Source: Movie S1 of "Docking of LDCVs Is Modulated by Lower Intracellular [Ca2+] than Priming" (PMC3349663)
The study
The authors use TIRF microscopy with whole-cell patch-clamp recording to follow large dense core vesicles (LDCVs) close to the plasma membrane while intracellular free calcium is held at a chosen level through the pipette solution, and ask whether calcium affects vesicle docking and priming.

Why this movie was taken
It is the example cell held at about 80 nM free calcium, near resting level; a companion movie shows a cell at about 650 nM. Vesicles carry neuropeptide Y fused to mCherry and appear as bright spots on a grey-scale image. TIRF lights only a thin layer at the cell's footprint (penetration depth about 226 nm), so a spot's brightness depends on its distance from the coverslip as well as its label content. Single panel. Recorded at 10 Hz for a stated 2 min, after 2 min of loading and before any stimulation; the file has about 301 distinct frames, so the interval between them is uncertain. Scale bar 2 µm according to the caption (unverified).

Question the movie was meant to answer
How do labelled vesicles move, and how long does each stay visible near the membrane, at this calcium level?

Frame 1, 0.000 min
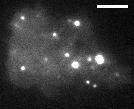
This chromaffin cell, an adrenal neuroendocrine cell, stores catecholamines and peptides in large dense core vesicles, and NPY-mCherry in their lumen marks those nearest the plasma membrane. In general, vesicles move through the cortical actin network, dock at the membrane through proteins such as Munc18-1, syntaxin-1 and synaptotagmin-1, and are primed as SNARE complexes begin to assemble, until a calcium rise triggers fusion. Here the pipette clamps calcium near 80 nM, well below the micromolar levels that drive rapid release, so the recording probes what comes before fusion: how tightly vesicles are held at the membrane, and for how long.

At this moment about ten distinct vesicle signals are scattered across the footprint, with a few fainter ones that are either deeper in the evanescent field or carry less label. The compact small spots fit single vesicles. The three largest are saturated, and may be heavily loaded vesicles, unresolved clusters or larger labelled organelles. The diffuse haze is probably out-of-focus label and autofluorescence, and it outlines where the cell adheres. Unlabelled vesicles would be invisible, so this is only a sample of the pool. One frame cannot separate docked vesicles from visitors; that requires their mobility and residence time.

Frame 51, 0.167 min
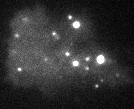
At this near-resting calcium level, the cell exchanges some of its membrane-proximal vesicles while holding others in place. Near one cell margin, a vesicle fades over several seconds into a blurred remnant. Just below it, another brightens from a faint patch, travels along the edge, then dims again, a visit lasting only seconds. One of the lower pair also fades almost completely. A neighbour of the upper large spot brightens abruptly late in the interval, and the vesicle beside the largest spot dims and returns.

These changes fit movement into and out of the evanescent field, probably from weak or failed tethering. The gradual fading and lack of a visible release cloud argue against fusion, and steady neighbours argue against bleaching. By contrast, the central vesicles and large spots barely move, suggesting attachment to the membrane or confinement by cortical actin. The lower-left vesicle stays bright while drifting roughly 0.2 µm outward, so staying near the membrane does not require complete immobility.

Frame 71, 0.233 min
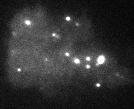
The cell now loses one of its brightest vesicle signals from the membrane zone, so brightness and earlier stillness did not guarantee stable attachment. The upper large signal declines progressively over about 3 s, slowly at first because saturation hides early dimming, until only a faint spot remains almost in place. Retreat into the cytoplasm by a few hundred nanometres, after its tethers failed, would explain this. The absence of a spreading NPY-mCherry cloud and the clamped low calcium make fusion less likely but do not exclude slow cargo loss. My earlier suggestion that the large signals were attached therefore fails for this one.

Traffic also runs the other way. A vesicle just below the one beside the largest signal brightens within the first second and stays, a lasting arrival. Near the upper margin, the blurred remnant brightens again and shifts inward, probably the same vesicle re-approaching the membrane. The edge vesicle below it fades after fluctuating, while the fainter of the lower pair reappears only briefly. The small central vesicle remains nearly fixed, but its larger neighbour creeps nearly 0.2 µm toward the upper margin while its saturated core shrinks, consistent with loose tethering or a yielding actin cage and a slight retreat.

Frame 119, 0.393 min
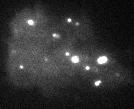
At clamped near-resting calcium the cell keeps trading membrane-proximal vesicles, with several arrivals and one clear departure in about ten seconds. Of the two vesicles between the central group and the largest signal, the upper fades within about 3 s to a weak haze while its neighbour stays bright, suggesting individual detachment. Another vesicle appears at the cell's left margin, shifts along it and dims again within seconds, perhaps the earlier edge vesicle making another brief visit.

Other arrivals last longer. The bright vesicle near the lower margin gains a close companion, probably its earlier partner returning, which remains and ends up barely resolved from it. The largest signal widens early and stays elongated, so it now probably contains more than one vesicle. The larger central vesicle brightens abruptly at the end, through approach to the membrane or a second vesicle joining it; no spreading NPY-mCherry cloud indicates fusion. The two bright left-side vesicles drift inward without fading, again suggesting loose tethering or actin-confined movement.

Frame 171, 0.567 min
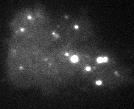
Neighbouring vesicles now change their hold on the membrane in opposite directions, so each vesicle's attachment seems to be set locally. In the upper pair, one vesicle fades over about 7 s to a faint spot while its partner stays dim for most of that time, then doubles in brightness within about 2 s as the first finishes fading. Focus drift or bleaching could not produce both changes; the first is probably retreating as the second approaches the membrane.

Near the left margin, a faint vesicle brightens, moves inward over several seconds and remains visible with strong fluctuations, a longer visit than the earlier ones there. The two left-side vesicles that had drifted without fading now both dim, the upper one with fluctuations, so staying bright while drifting did not mean a secure hold.

The largest signal separates into two touching lobes, supporting at least two vesicles moving semi-independently. The lower-margin pair instead merges into one compact spot, so the companion may have left or be unresolved. The largest central vesicle stays bright and nearly fixed, the best candidate here for stable docking.

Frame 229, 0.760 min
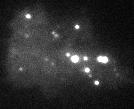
The cell is still both capturing and losing vesicles at the membrane. Beside the largest central vesicle, another flickers faintly, then brightens from haze to a compact spot within about 2 s and holds there for the remaining 5 s. This is about where a vesicle faded earlier, so it may be the same one returning from just below the membrane; rapid brightening with little sideways movement fits a short inward step followed by capture, though it cannot show whether docking proteins have engaged.

Other visits fail. The left-margin arrival travels about 0.5 µm inward while staying visible, then fades to haze in little more than a second, ending a stay of nearly 20 s. The upper-pair vesicle that had faded flashes back for about 1.2 s, switching on and off within 0.4 s each way with no cloud, and a vesicle near the right-hand margin brightens, then fades over about 10 s. Detachment probably explains these, but a very fast fusion event could be missed here.

One lobe of the paired signal shrinks, then enlarges abruptly while its partner stays bright, strengthening the case for separate vesicles. The lower-margin signal becomes round and dimmer, so its companion has probably left. The largest central vesicle remains nearly fixed.

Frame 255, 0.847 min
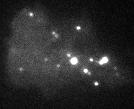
The cell's newest arrival fails to hold its place at the membrane. The vesicle that had approached beside the largest central one brightens for another 2–3 s, then slides toward the paired vesicles and shrinks sharply over the last second. Its approach therefore did not lead to stable docking. The absence of a spreading NPY-mCherry cloud favours retreat over fusion.

The upper-left vesicle shows how reversible this hold is: it fades almost completely over about 3 s, then reappears within 1 s almost where it vanished. It was probably still loaded and just out of reach of the membrane, which argues against release.

Other vesicles roam while in view. The paired lobes pivot around each other without separating, as if sharing one actin pocket, and a faint vesicle in the cell's middle travels toward the central group. The largest central vesicle also creeps slightly, as do some neighbours, while the lower-left vesicle barely moves, so local cortical movement is likelier than drift of the whole cell.

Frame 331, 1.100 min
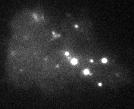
The cell's vesicles keep making short, reversible excursions at the membrane rather than committing to it. The arrival that had shrunk in the last interval stays small for about 4 s, regains its brightness within about 2 s, holds it for some 6 s, then dims over the final few seconds, so its earlier retreat was incomplete; it still carried cargo, which weakens any fusion reading. The vesicle near the upper right likewise nearly vanishes and returns within about 5 s, slightly displaced.

The brighter vesicle of the pair below the central group flickers, then jumps in brightness within about 2.5 s and stays bright. This probably reflects closer approach, though a second vesicle joining it is possible. Another small vesicle appears against the largest central one, moves toward that vesicle's neighbour and fades, probably a brief lateral passage through the actin cortex.

The paired lobes shrink into one round spot, so one vesicle has probably left or lies hidden by its partner. Near the upper margin, a compact vesicle gives way to a lasting blur, better explained by retreat than by rapid release. The largest central vesicle remains the steadiest.

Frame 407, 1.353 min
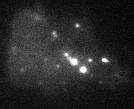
The cell loses a vesicle that had looked securely held, showing that a long stay near the membrane can end abruptly. The lower-margin vesicle brightens somewhat and creeps about 0.15 µm inward for 9 s, then collapses within about 0.8 s to a faint remnant that keeps its place and fades over the next few seconds. Sudden tether failure and retreat would explain this, and a remnant in place fits a vesicle still loaded just below the membrane. No spreading NPY-mCherry cloud is visible, but a fusion with partial cargo release would lose light this fast and could fall between samples.

Mobility and residence also separate elsewhere. The large vesicle below the central group stays saturated while moving toward its neighbours, leaving its faint companion behind, so it is probably loosely tethered or carried by shifting cortical actin. Between it and the bright vesicle near the tapered edge, a smaller vesicle dims and recovers in place, consistent with small excursions in depth.

On the left, another vesicle visits for only about 5 s, and the upper-margin blur fades further, supporting retreat. The tapered-edge signal elongates at the end, perhaps because a second vesicle is emerging beside it.

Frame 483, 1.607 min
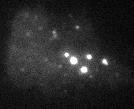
One vesicle now goes from repeated shallow excursions to a longer stay near the membrane. The small vesicle inland of the tapered-edge signal almost vanishes for about 2 s, then returns in two quick steps, each within about a second and roughly 3 s apart, and holds for about 8 s while creeping sideways. With a penetration depth near 226 nm, each doubling of brightness needs only about 160 nm of approach, so its at least fourfold rise needs little more than 300 nm; stronger tethering is plausible, though another, more heavily loaded vesicle could have joined or replaced it at the second step. Continued motion means this need not be full docking.

Other vesicles do not follow in step. The upper-right vesicle also brightens over the first 6 s, but then dims gradually and more sharply in the last 2–3 s, and the upper-left pair weakens without disappearing. The lower-margin remnant fades away, completing that vesicle's loss from view. At the tapered edge, a faint companion briefly resolves before the signal elongates again, supporting a second vesicle there. The two largest signals barely move, and no NPY-mCherry cloud indicates fusion.

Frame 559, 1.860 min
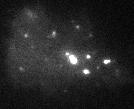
Several vesicles that looked well held now change their grip on the membrane, so even the longer stays at near-resting calcium remain provisional. The vesicle inland of the tapered edge holds its brightness for about 8 s, then shrinks over the last 7 s but stays bright: it is probably retreating slightly. The faint vesicle that had parked beside the central group for about 45 s disappears in the first 2–3 s. The small vesicle touching the largest central signal weakens too, while that signal lengthens toward it over the last 8 s. A second vesicle rising into the evanescent field is likelier than one vesicle changing shape.

At the tapered edge, two vesicles separate clearly, merge, appear as one, then spread apart again along a different axis, confirming independent movement, perhaps within a shared actin pocket. The large lower vesicle creeps outward, and a faint companion appears beside it.

New traffic continues: on the left a vesicle appears and stays at least 5 s, while the upper-right vesicle almost disappears, recovers almost in place and has dimmed again by the end, indicating retained cargo. No NPY-mCherry cloud suggests release.

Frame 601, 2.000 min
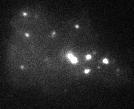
Vesicles go on arriving and leaving as the recording ends, so the cell does not settle into a fixed docked population at this calcium level. At the upper-left margin, a lingering blur gives way to a compact, bright vesicle within about 0.8 s, probably as one approaches the membrane from just below. Near the upper right, a small vesicle brightens, shifts toward the cell edge and vanishes within about 5 s, while its neighbour strengthens over the last 3 s.

The vesicle inland of the tapered edge enlarges again over about 6 s, so its earlier weakening was a reversible excursion rather than lost attachment. The largest central signal resolves into two bright lobes, supporting at least two vesicles; the small one beside it has retreated or is hidden in their glare. The tapered-edge pair becomes one nearly round spot, while the lower vesicle's companion separates briefly, then closes in.

No NPY-mCherry cloud is visible. Residence therefore ranges from seconds to nearly the whole recording, and long stays still include movement, probably reflecting reversible tethering within a shifting actin cortex.

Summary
The bovine chromaffin cell stores peptide cargo in LDCVs, and NPY-mCherry shows those within a few hundred nanometres of the membrane. In other work, such vesicles pass through cortical actin, need syntaxin for docking [PMC1762430], with Munc18-1 and synaptotagmin-1 also involved, and are then primed. With calcium clamped near 80 nM, this cell kept exchanging vesicles. By 0.233 min a large, previously still vesicle near the upper right had largely withdrawn, while a neighbour there had been bright since about 0.14 min. By 0.393 min a companion had reached the lower-margin vesicle. A left-margin arrival travelled about 0.5 µm inward and was lost by 0.760 min. Around 0.847 min vesicles vanished and returned within seconds. By 1.353 min the lower-margin vesicle had collapsed, in about 0.8 s, to a remnant after more than a minute, while a vesicle below the central group stayed bright as it moved. A smaller vesicle inland of the tapered edge strengthened in two quick steps by 1.607 min, weakened, then recovered by 2.000 min. The largest central signal persisted but crept, ending as two lobes. I saw no spreading cargo cloud; weak, reversible tethering within shifting actin probably explains most changes. In similar cells, fusion was scored as loss to background in under 200 ms, often but not always with a cloud, and slow fusion can look like retreat [PMC1876815], so sampling about every 0.4 s cannot exclude it.

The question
The movie answers this partly. Vesicles make slow lateral creeps of a few tenths of a micrometre, occasional faster passages, and excursions in depth that often begin or end within 1–2 s. Visits last from about 1 s (near 0.6 min) through 5–20 s (0.760, 1.353, 2.000 min) to more than a minute (lower-margin vesicle, lost by 1.353 min), and a few sites, including the largest central one, stay occupied throughout; the lower-left one does too, though it became very faint near 1.1 min. Long stays are minimum estimates because recording starts and stops mid-visit. Merging signals, saturation and re-entry make identities uncertain, the haze loses over a third of its brightness, probably by bleaching, which can mimic slow retreat, and the uncertain frame interval affects all durations. Visibility does not prove docking. In the companion cell at 650 nM, vesicles tracked long enough to measure shifted by a median of about 0.03 µm in 10 s against about 0.08 µm here, in the direction of firmer holding at higher calcium; visitors also appear there, and one noisier cell per condition cannot establish a calcium effect.

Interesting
First, some vesicles vanish and reappear almost in place (upper-left, around 0.847 min). This could mean actin cages or long tethers retain them just below the membrane. I am moderately confident of the returns, less of the mechanism. Two-depth TIRF with sparse photoactivated label, with and without latrunculin, would test it.

Second, pairs at the tapered edge and upper left stay close while their members move or change brightness separately, suggesting shared pockets or vesicle–vesicle links. I am fairly confident there are two vesicles at the tapered edge, but not of a link. Two-colour cargo labelling with super-resolution actin imaging could separate these, and pair-distance analysis would test for chance proximity.

Third, a faint signal in the left-centre scarcely moves during the whole recording, while brighter vesicles roam, and loses more than half its brightness steadily, somewhat more than the haze. It could be a deeper, firmly held vesicle that is bleaching, or cargo left on the membrane after earlier fusion. Confidence is low; a pH-sensitive NPY reporter with brief external acidification would distinguish them.

